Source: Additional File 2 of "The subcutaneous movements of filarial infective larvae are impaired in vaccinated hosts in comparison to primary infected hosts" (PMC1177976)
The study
The authors film infective larvae (L3) of the filarial nematode Litomosoides sigmodontis in tissue from BALB/c mice, either primary-infected or previously vaccinated with irradiated larvae, to assess how the larvae move. Mice were killed 6 hours after subcutaneous inoculation of 200 larvae; slices of subcutaneous tissue about 50 µm thick were cut near the inoculation site and mounted in RPMI 1640 medium.

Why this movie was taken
It is the example of a larva in subcutaneous tissue that the text cites for primary-infected mice; the caption does not state the group. Light microscopy, no marker or stain mentioned, single panel. The paper says that the fibrous structure of the tissue and infiltrated host cells (mainly neutrophils) are visible. Stated magnification × 200; no scale bar or clock. Recordings were made at 25 frames per second; the playback speed of this file, and whether it joins several views, are not stated.

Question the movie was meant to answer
How does an infective larva move in subcutaneous tissue (type of body movement, direction, speed, head movements), and how does it interact with its surroundings?

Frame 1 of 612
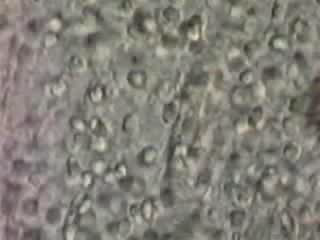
This is the battleground that an infective filarial larva must cross within hours of entering the skin: loose subcutaneous connective tissue, already filled with host leukocytes. Many rounded, refractile cells lie singly or in small clusters. The paper identifies the infiltrate as mainly neutrophils, although unstained cells cannot be typed individually here. One pair of long edges, a dark one and a paler one about two cell widths apart, runs between the cells and probably outlines the larva's shaft; thinner strands elsewhere are probably connective-tissue fibres, which could act as both obstacles and footholds.

An L3 is a slender worm, far longer than any of these cells. Like other nematodes, it has only longitudinal body-wall muscle, which works against a pressurised body cavity and a flexible cuticle; alternating contraction on opposite sides bends the body, and pushing those bends against the surroundings produces thrust. From other work, L. sigmodontis larvae leave the skin through the lymphatics within a couple of days and collect in the pleural cavity at about days 4 to 6 (PMC5438187), so early movement helps determine whether they escape the inflamed site. The film asks how the larva travels and probes with its head, and whether fibres or leukocytes hinder it.

A single still cannot tell whether the leukocytes are moving or attached to anything. The slice has no circulation, so any later movement would have to come from the worm, the cells themselves or the preparation.

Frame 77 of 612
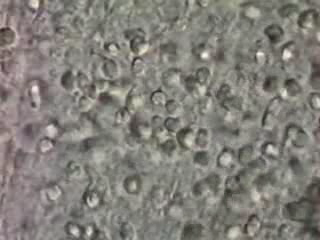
The larva swings one end repeatedly from side to side through the infiltrate instead of advancing steadily. It is already plain a few frames after the start, as a shaft about two leukocytes wide that bows and reaches up to a cluster of cells. Its end then turns to one side of the cluster, comes back and presses into or under it, and swings to the far side, an excursion of roughly four body widths once the stage shift is allowed for. At least two smaller swings follow before it sinks from clear view. Such alternation fits longitudinal muscle shortening first on one flank, then on the other, with tilting through depth making the end fade and return. This end is plausibly the head, but no mouth or tail confirms that.

Leukocytes in the cluster shift and regroup as the body comes and goes, while more distant cells keep their arrangement. That suggests the larva pushes locally through soft, yielding tissue, with no sign that neutrophils hold it. The early shift of the whole field is stage movement, so it gives no measure of larval travel.

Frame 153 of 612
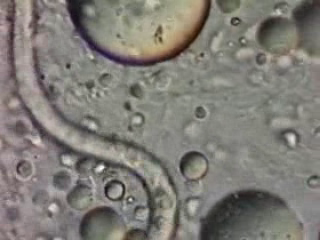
The larva is now throwing its whole body into broad, alternating bends, the undulation expected when longitudinal muscle contracts on opposite sides at different points along the worm. The recording has moved to another view, so this may not be the same larva or depth. In about fifty frames the visible length swings back and forth beside a large sphere, by several body widths each time, and ends in a smooth S with two opposite curves.

The large spheres largely keep their places during these swings, so the motion belongs to the worm. They are probably fat droplets released from cut adipocytes, though air bubbles are possible. Leukocytes are sparser here, and those near the body neither coat nor visibly restrain it. Such wide sideways sweeps suggest loose or partly fluid surroundings, where bends slip and may yield little thrust. Neither end is in view, so I cannot read direction, net advance or head probing.

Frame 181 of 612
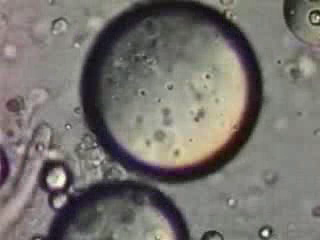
The larva is thrashing quickly. Within about five frames the S-bend collapses and its lower half sweeps out of place, then the body straightens and bows the other way. Such a fast reversal fits longitudinal muscle on opposite sides contracting in turn, with the pressurised body and elastic cuticle probably helping it spring back. The sweep churns the small cells and droplets that lay inside the bend, and they settle in a new arrangement, whereas the larger spheres barely shift. The larva is therefore stirring loose, fluid material, which supports slipping more than efficient thrust. It also fades partly because the focus is changing.

The stage then moves along the worm, past the large sphere that lay beside it, which probably reappears as the lower of two touching or nearly touching spheres. One narrow, rounded end now lies beside leukocytes and small droplets, so it probably belongs to the same larva as the thrashing shaft. It may be a probing head, but mouth and tail features are unresolved. Nothing visibly grips or coats this end, and stage movement prevents any measure of advance.

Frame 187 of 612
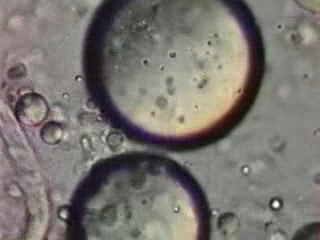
The larva reverses its bend within about six frames and pushes its flank outward, showing how much force a sideways stroke transmits. The rounded end that lay beside the droplets has swung out of view, and the shaft now bows convexly toward the large spheres. Longitudinal muscle on the far, concave side is probably contracting as the opposite side lengthens.

The surroundings give way unevenly. Allowing for the stage shift, the lower large sphere slides away from the larva by roughly a body width, mostly during the rapid part of the bend, and small droplets beyond it drift the same way. The two droplets near the tip are instead carried along the body, toward where the end went. Leukocytes between the large spheres and a cell beyond the tip hold their places better. Much of the stroke therefore seems spent displacing fluid and loose droplets. No cell visibly tethers the body, but the swing does not establish forward travel.

Unlike in the earlier sweep, a large sphere does move here.

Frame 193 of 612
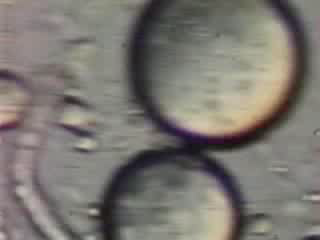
The larva reverses its bend again, and the loose material beside it follows. The flank that had bowed toward the large spheres flattens, then curves inward, so the concave side now faces them and a gap opens between the shaft and the two droplets it had nearly touched. Longitudinal muscle on the sphere-facing side has probably become the shortening side.

Allowing for the stage jump at the end, the lower large sphere drifts back toward the larva by roughly half a body width and comes to rest against the upper one. The small droplets nearest the body move the same way, and those farther off barely move, which fits fluid drawn into the space the retreating flank leaves.

The push and return largely cancel, supporting a thrash in fluid with little grip. No leukocyte visibly holds the body. A blurred end seems to return beyond the two droplets, but it is too indistinct to judge direction or head probing.

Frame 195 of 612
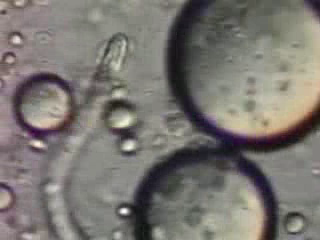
The larva keeps bending, and one of its ends can now be placed: a narrow, rounded tip reaches beyond the two droplets, continuous with a shaft that curves away between them and a larger droplet. Once the stage shift is allowed for, the shaft farther from the tip has moved away from the large spheres by roughly a body width, while the part beside the two droplets has moved slightly toward them, nearly closing the gap. Opposite movements along one body fit local, unequal shortening of the longitudinal muscles rather than rigid drift.

The tip is sharp while the shaft behind it is softer, so the worm probably tilts through depth. Fine lines inside the tip do not settle whether it is head or tail. No leukocyte adheres to it, and two frames cannot show advance.

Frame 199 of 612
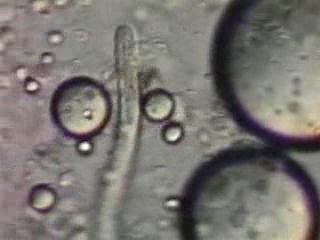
The larva sweeps its free end sideways and straightens out. Allowing for the stage shift, the tip moves about two body widths away from the large spheres, nearly all of it in the first frame, while the shaft behind the droplets moves about half a width the opposite way. The deep curve opens into a shallow one, which fits muscle on the concave, sphere-facing side relaxing as the outer side shortens, probably helped by elastic recoil of the pressurised body.

Over the next three frames the end appears to reach about one body width farther along its own axis. That could be forward sliding, straightening or the tip tilting into focus, so it is not yet proof of advance.

The shaft threads between a medium droplet and the two smaller ones, which drift tipward by about half a width, probably dragged by the body or moving fluid. A dark clump lies beside the shaft without visibly restraining it. The swing could be head probing, but the end remains unidentified.

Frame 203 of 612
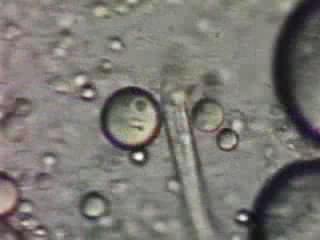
The larva is sending its bend back the other way, pivoting where it threads between the droplets. Allowing for the stage shift, the shaft farther from the tip swings nearly two body widths toward the large spheres, while the part between the droplets moves slightly the opposite way. The body passes from convex toward the spheres, through nearly straight, to a slant with slight concavity on that side, so the sphere-facing longitudinal muscle is probably now shortening.

The lower large sphere shifts away by roughly half a body width as the shaft approaches, consistent with fluid pushed ahead of it. The droplets flanking the pivot follow the small opposite movement. They are too loose to be firm anchors.

The tip first moves half a width farther from the spheres, then is lost in blur. It may have tilted out of focus or withdrawn, which weakens the case for forward sliding. A gap opens between the shaft and the dark clump, so the clump was not firmly attached.

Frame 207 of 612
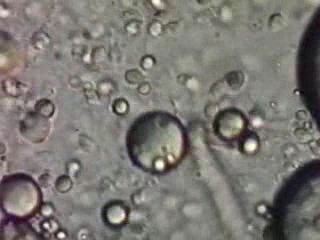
The larva appears to pull its tip back between the droplets, more than undoing the outward reach that raised the question of forward sliding. Allowing for the stage shift, the visible rounded end lies roughly a body width and a half farther back along the worm's axis than just before, and about four widths behind its greatest reach so far, while the shaft becomes straighter and more slanted with little further sideways swing. Tilting through depth could shorten it too, since the larva is now soft while nearby cells are sharp.

The surroundings favour some real withdrawal. The medium droplet slides nearly a body width the same way, passing across a bright droplet that stays put, and another droplet beyond it drifts toward the vacated space. Shaft drag and fluid flowing in behind the tip would both do this. The paired droplets follow only slightly.

The dark clump now resolves into rounded cells, plausibly leukocytes. They stay put as the tip retreats, so they are not attached to it. This back-and-forth could be probing, but head and tail remain indistinguishable.

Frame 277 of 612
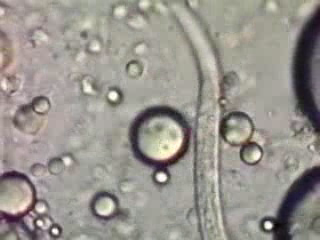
The larva repeatedly drives one end out past the droplets and pulls it back, so its long reach is mostly recovered ground rather than travel. From its withdrawn position the tip shoots out by about five body widths within some fifteen frames. It then folds over the medium droplet and retreats until its visible end lies back beside the droplets, extends again, folds and shortens again, and ends in another long reach beyond the edge of view. Measured against the upper large sphere, this last reach passes the best one before the withdrawal by at least one and a half body widths, and tilt could account for part of that.

Between thrusts, the leading end curves first away from the large spheres, then toward them, while the shaft behind sweeps more than two body widths. Alternating longitudinal muscle shortening probably drives both bending and thrust, with drag and yielding neighbours giving little purchase. Leading and searching make this end more likely the head. In living dermis, L. sigmodontis larvae likewise spend most of their time in short backward and forward movements, with net travel confined to bursts (PMC6603047).

The shaft slides beside a dark leukocyte, which keeps its place and neither holds the larva nor is dragged.

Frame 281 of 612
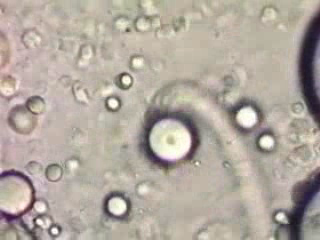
The larva folds its leading end into a tight hook, turning away from the large spheres and curling around the medium droplet. Within about three frames the nearly straight end bends over, and the outermost curve lies roughly three body widths short of the earlier reach. Longitudinal muscle on the droplet-facing, concave side is probably shortening strongly near the front, while the shaft behind swings about two widths toward the large spheres. Some true withdrawal is possible, but the tip is blurred and may continue behind the droplet, so curling and tilt explain much of the loss.

The surrounding material swirls with the stroke: cells beyond the hook move back toward it, loose droplets beside the shaft follow its swing, and the paired droplets slide outward, while far cells barely shift. That points to fluid stirred by the body. The dark leukocyte stays put, again unattached. The larva folded over this droplet more than once in the preceding strokes, so steep turning is part of its repeated search.

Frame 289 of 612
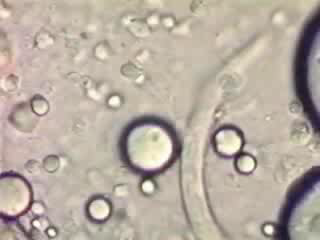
The larva unrolls its hook and whips the leading end to the opposite side. Within about three frames the curl around the medium droplet opens into a C, and the end then leans toward the large spheres, several body widths from where it hooked. Longitudinal muscle on the sphere-facing side has probably taken over the shortening. The tip regains at least two body widths of reach, so much of the earlier loss was curling rather than withdrawal.

The shaft behind swings first toward the spheres, then about two widths back. During unrolling, the medium and paired droplets slide rearward by roughly a body width as the end extends, as expected if the body pushes fluid back. Cells on the side it leaves later drift after it, as does the lower large sphere. The shaft now borders the medium droplet, a yielding support at best. The dark leukocyte overlaps the shaft without moving, probably at another depth.

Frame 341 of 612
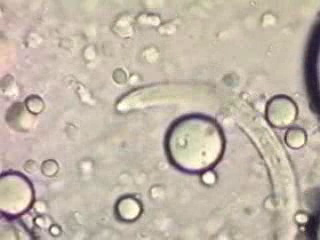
The larva keeps searching on the spot, whipping its leading end from side to side with little added reach. The end draws back, bends briefly toward the large spheres, folds away from them, then arches widely back until its tip lies at the upper sphere's rim. It swings to the opposite side close to several leukocytes, straightens, and finally folds over the medium droplet, repeating the earlier hook. Longitudinal muscle must be shortening first on one side and then the other, switching several times in about fifty frames. When the worm is nearly straight, its tip reaches similar distances, so this interval shows no clear further headway.

The final stroke displaces its neighbours most. The shaft bows toward the large spheres as the tip goes the other way; the medium and paired droplets travel with it by about one and a half body widths or slightly more, and the lower large sphere is pushed outward. Distant cells scarcely move, so the body stirs nearby fluid and yielding droplets give it little purchase.

The dark leukocyte stays put, and those the tip passed do not visibly cling to it. The end is now sharply outlined and tapered, but head structures remain unresolved.

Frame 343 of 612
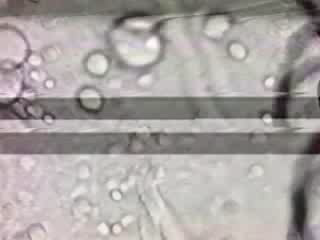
The larva has unfolded its leading end and extended it again, although the picture breaks into strips just as this happens. The lowest strip shows the far part of the same field, with the narrowing pale end pointing among the small cells and droplets that lay ahead of it, roughly three body widths from where the hooked tip was two frames earlier. The uppermost strip shows the near part, with a faint, defocused shaft running between the medium droplet and the smaller pair.

The medium droplet keeps its usual place relative to the large sphere's edge, having swung back with the shaft, so this is the same larva at the same site and not a new scene. Release of the shortened, concave side, with elastic recoil of the pressurised body, would unfold it this fast. A brief loss of recording cannot be excluded, so the speed is only approximate. No small cell is clearly attached to the end.

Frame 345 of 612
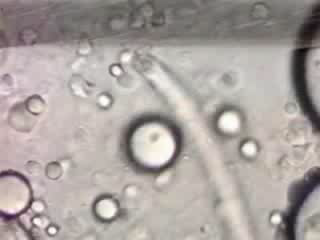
The larva holds its leading end extended, clear of the medium droplet. The shaft threads between that droplet and the smaller pair in one shallow arc, and the end lies about four body widths beyond, beside small droplets and rounded cells. Longitudinal muscle on the two sides is probably closer to balance than in the hook, with only slight shortening on the concave side.

The small objects around the end keep nearly their arrangement of two frames before, and the droplets beside the shaft hardly move, so this is a short pause between strokes. The shaft is slightly more slanted than before, so it may have swung a little.

Rounded outlines overlap the tip, but overlap in depth cannot be told from contact, and nothing visibly restrains it. This reach restores extension without proving new travel.

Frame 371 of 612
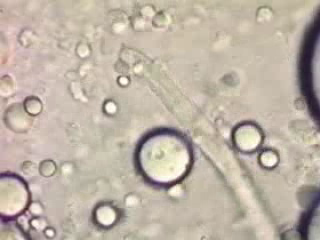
The larva goes through another full cycle of bending, reaching and pulling back, and ends almost where it began. Its leading end first arches over the medium droplet, then quickly unfolds and straightens. It extends to the edge of the leukocyte cluster ahead, over a body width beyond the previous reach, then withdraws by about one width. Longitudinal muscle probably shortened first on the droplet-facing side, then in a more balanced way as the worm straightened.

During the unfolding, the medium and paired droplets slip rearward by half a width or more, as if the thrust were spent on yielding material. At the end, the shaft swings toward the large spheres, carrying these droplets along, while the tip swings away from them. Distant cells hardly move.

The leukocytes stay near their places as the tip retreats, so touching or approaching them did not tether it. Fine lengthwise lines inside this end could be the oesophagus, which would fit a head, but mouthparts remain unresolved.

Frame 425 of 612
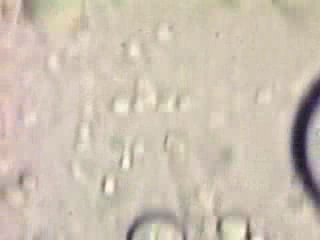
The larva makes two wide side-to-side searches, reaching to about the leukocyte cluster without passing clear of it. Its leading end first swings toward the large spheres and crosses the dark leukocyte, then returns toward the cluster. It swings over again, farther, while the shaft behind moves about three body widths the other way, so the worm forms a C open toward the spheres and longitudinal muscle on that side is probably shortening. The lower large sphere follows the departing shaft by more than a width, as fluid fills the vacated space, then returns as the bend reverses. The end folds the other way over the medium droplet before the body straightens toward the cluster.

The cluster and the dark leukocyte stay near their places, so these meetings produced no visible attachment. Lengthwise lines sharpen inside the extended end, fitting an oesophagus, although cuticle edges remain possible.

The stage then travels along the shaft, exposing a smooth rearward stretch with no visible cell cover, and back past the end. The end finally appears short of the cluster, suggesting withdrawal, but motion blur could hide its tip. No lasting advance is established.

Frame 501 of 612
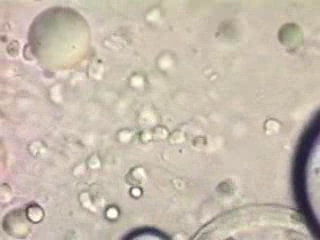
The larva meets the leukocyte cluster several times and drags one of its cells about, then turns sharply away. Its leading end folds away from the large spheres and extends to touch or overlap the row's near end, swings off toward the spheres, and comes back to the row's end cell. It then pushes into the opposite end of the row, and sweeps along the whole row toward the spheres. Longitudinal muscle shortening must switch sides with each swing.

The row is shaken straighter, and its end cell is the most mobile: it shifts toward the spheres when the tip goes that way and back again. As the end recoils from the last sweep, a dark rounded cell moves with the tip, off the row by nearly two body widths, and is then left behind; a similar cell is back at the row's end within about four frames. That is much faster than crawling. Brief sticking to the cuticle and suction in the larva's wake both fit, but nothing stays attached.

The worm finishes arched beside the large spheres, its tip hidden, several body widths short of the cluster. This is vigorous probing and turning, without lasting advance.

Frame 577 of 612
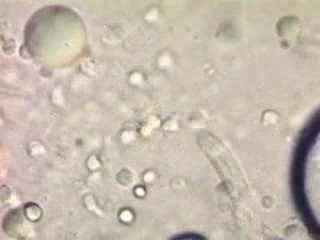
The larva sweeps its leading end back and forth across the same arc, pressing close to individual leukocytes. The arched end straightens alongside a large sphere until its tip meets or overlaps a single rounded cell, draws back out of focus, and swings to the near end of the leukocyte row. It alternates between the two several more times, arching once more beside the sphere, and ends near the row. Such alternation fits the longitudinal muscles on opposite sides shortening in turn.

The two targets respond differently. The single cell hardly leaves its place and is left behind each time, so it is probably held by tissue or by the preparation. The row's end cell is loose. When the end sweeps from the row toward the spheres, a dark rounded cell disappears from the row and lies by the larva's flank, about two body widths away; it waits there while the tip meets the single cell, then a cell is back near the row when the end returns. The larva's wake or a brief touch probably carried it, and a narrow gap opens between it and the body, so it is not firmly attached. The dark leukocyte stays put as the shaft crosses it, and each full reach is similar, so the larva probes vigorously without lasting advance.

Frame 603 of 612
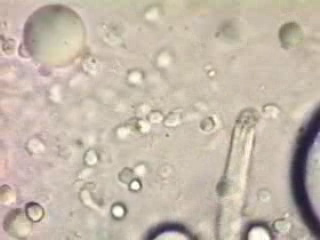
The larva goes on searching over the same arc, now reaching farther and passing over a cell rather than stopping at it. Its end straightens toward the single leukocyte, swings back while tilting out of focus, then curves into the near end of the row. It next whips across to the single cell, which shows through the body as the tip reaches about a width past it. Muscle shortening has probably switched from the row-facing to the opposite side. That reach exceeds the earlier ones, but the end then recoils or tilts back, so there is no lasting advance.

The shaft pivots near the dark leukocyte, and the dark-rimmed droplet behind it shifts opposite to the tip. The row's end cell moves away as the tip arrives and drifts back as it leaves, probably carried by fluid. The single cell stays put, unattached.

Lengthwise lines and a granular-looking tip sharpen at the end, still compatible with a head, but unproven.

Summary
An L3 bends by shortening longitudinal muscle on alternate sides against a pressurised body and a flexible cuticle, and gains travel only where its surroundings resist those bends. Times are frame numbers; the 612 frames, the last few black, last about 24 s if playback is 25 frames per second. In the opening leukocyte-rich tissue a larva is visible within a few frames, and its end swings about four body widths around a cell cluster (3–73). The film then dissolves to a fluid-rich view (about 95–103), where a larva, possibly another one, thrashes beside large spheres, probably fat droplets. Its bends reverse within 5–6 frames (181–193), with fluid and droplets swept to and fro. From 195 one end is followed: it reaches out, withdraws by about four body widths (201–207), shoots out again by about five (207–223), and keeps extending, folding and retreating to 603. The picture rolls at 343.

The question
The movie answers partly. Body movement is clear: vigorous alternating bending, with hooks and reversals (181–203, 277–341). Direction is back and forth. The apparent five-width advance between 207 and 277 mostly regains a preceding withdrawal; against the upper large sphere the end gains at least one and a half widths on its reach at 201, and later full reaches vary by about a width or two without being held. Head movements are probably wide exploratory sweeps (371–603), since lengthwise lines fit an oesophagus, but the head is unproven. Interaction is mainly mechanical: droplets yield, loose leukocytes are pushed or briefly carried (485–497, 551–573), others stay put, and none visibly restrains the larva. Speed cannot be given without a scale bar or confirmed playback rate. This film includes no vaccinated comparison, and the fluid-rich view may not represent intact tissue.

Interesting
1. The front searches the same arc with similar reach from 277 to 603. Strokes may slip in fluid, as swimming C. elegans do (PMC2430527); the unseen rear may be held; or this may be the normal probing phase, since larvae in living dermis spend most of their time in short backward and forward movements between bursts of about 0.1 mm per minute (PMC6603047), a pace that would show little in 24 s. Confidence is high for the repeated reach and low for the cause. Filming whole larvae for longer, in media or gels of graded stiffness, would separate these.

2. Leukocytes near or touching the larva do not stay attached, yet a loose cell twice moves with the end by about two body widths and is released. Wake flow or weak, brief sticking could do this; durable attachment may need antibody or complement, as killing of Onchocerca volvulus L3 in vaccinated mice does (PMC12546713), or rapid motion may shear cells off. The same authors' film of a larva held by cell clumps shows how different firm attachment looks. Confidence is moderate for no lasting adhesion here and low for the cause. Labelled neutrophils filmed with moving and immobilised larvae, with and without immune serum or active complement, would test it.

3. The larva folds steeply over the medium droplet again and again (231–233, 257, 281, 341), suggesting it may steer by touch, although it folds elsewhere too and chance bending could explain this. Fixed posts spaced to match the body wave speed up C. elegans about tenfold (PMC2430527), whereas this droplet slides away under each stroke. Confidence is low. Fixed and loose beads placed around larvae would show whether contact triggers turning and whether firm supports restore travel.

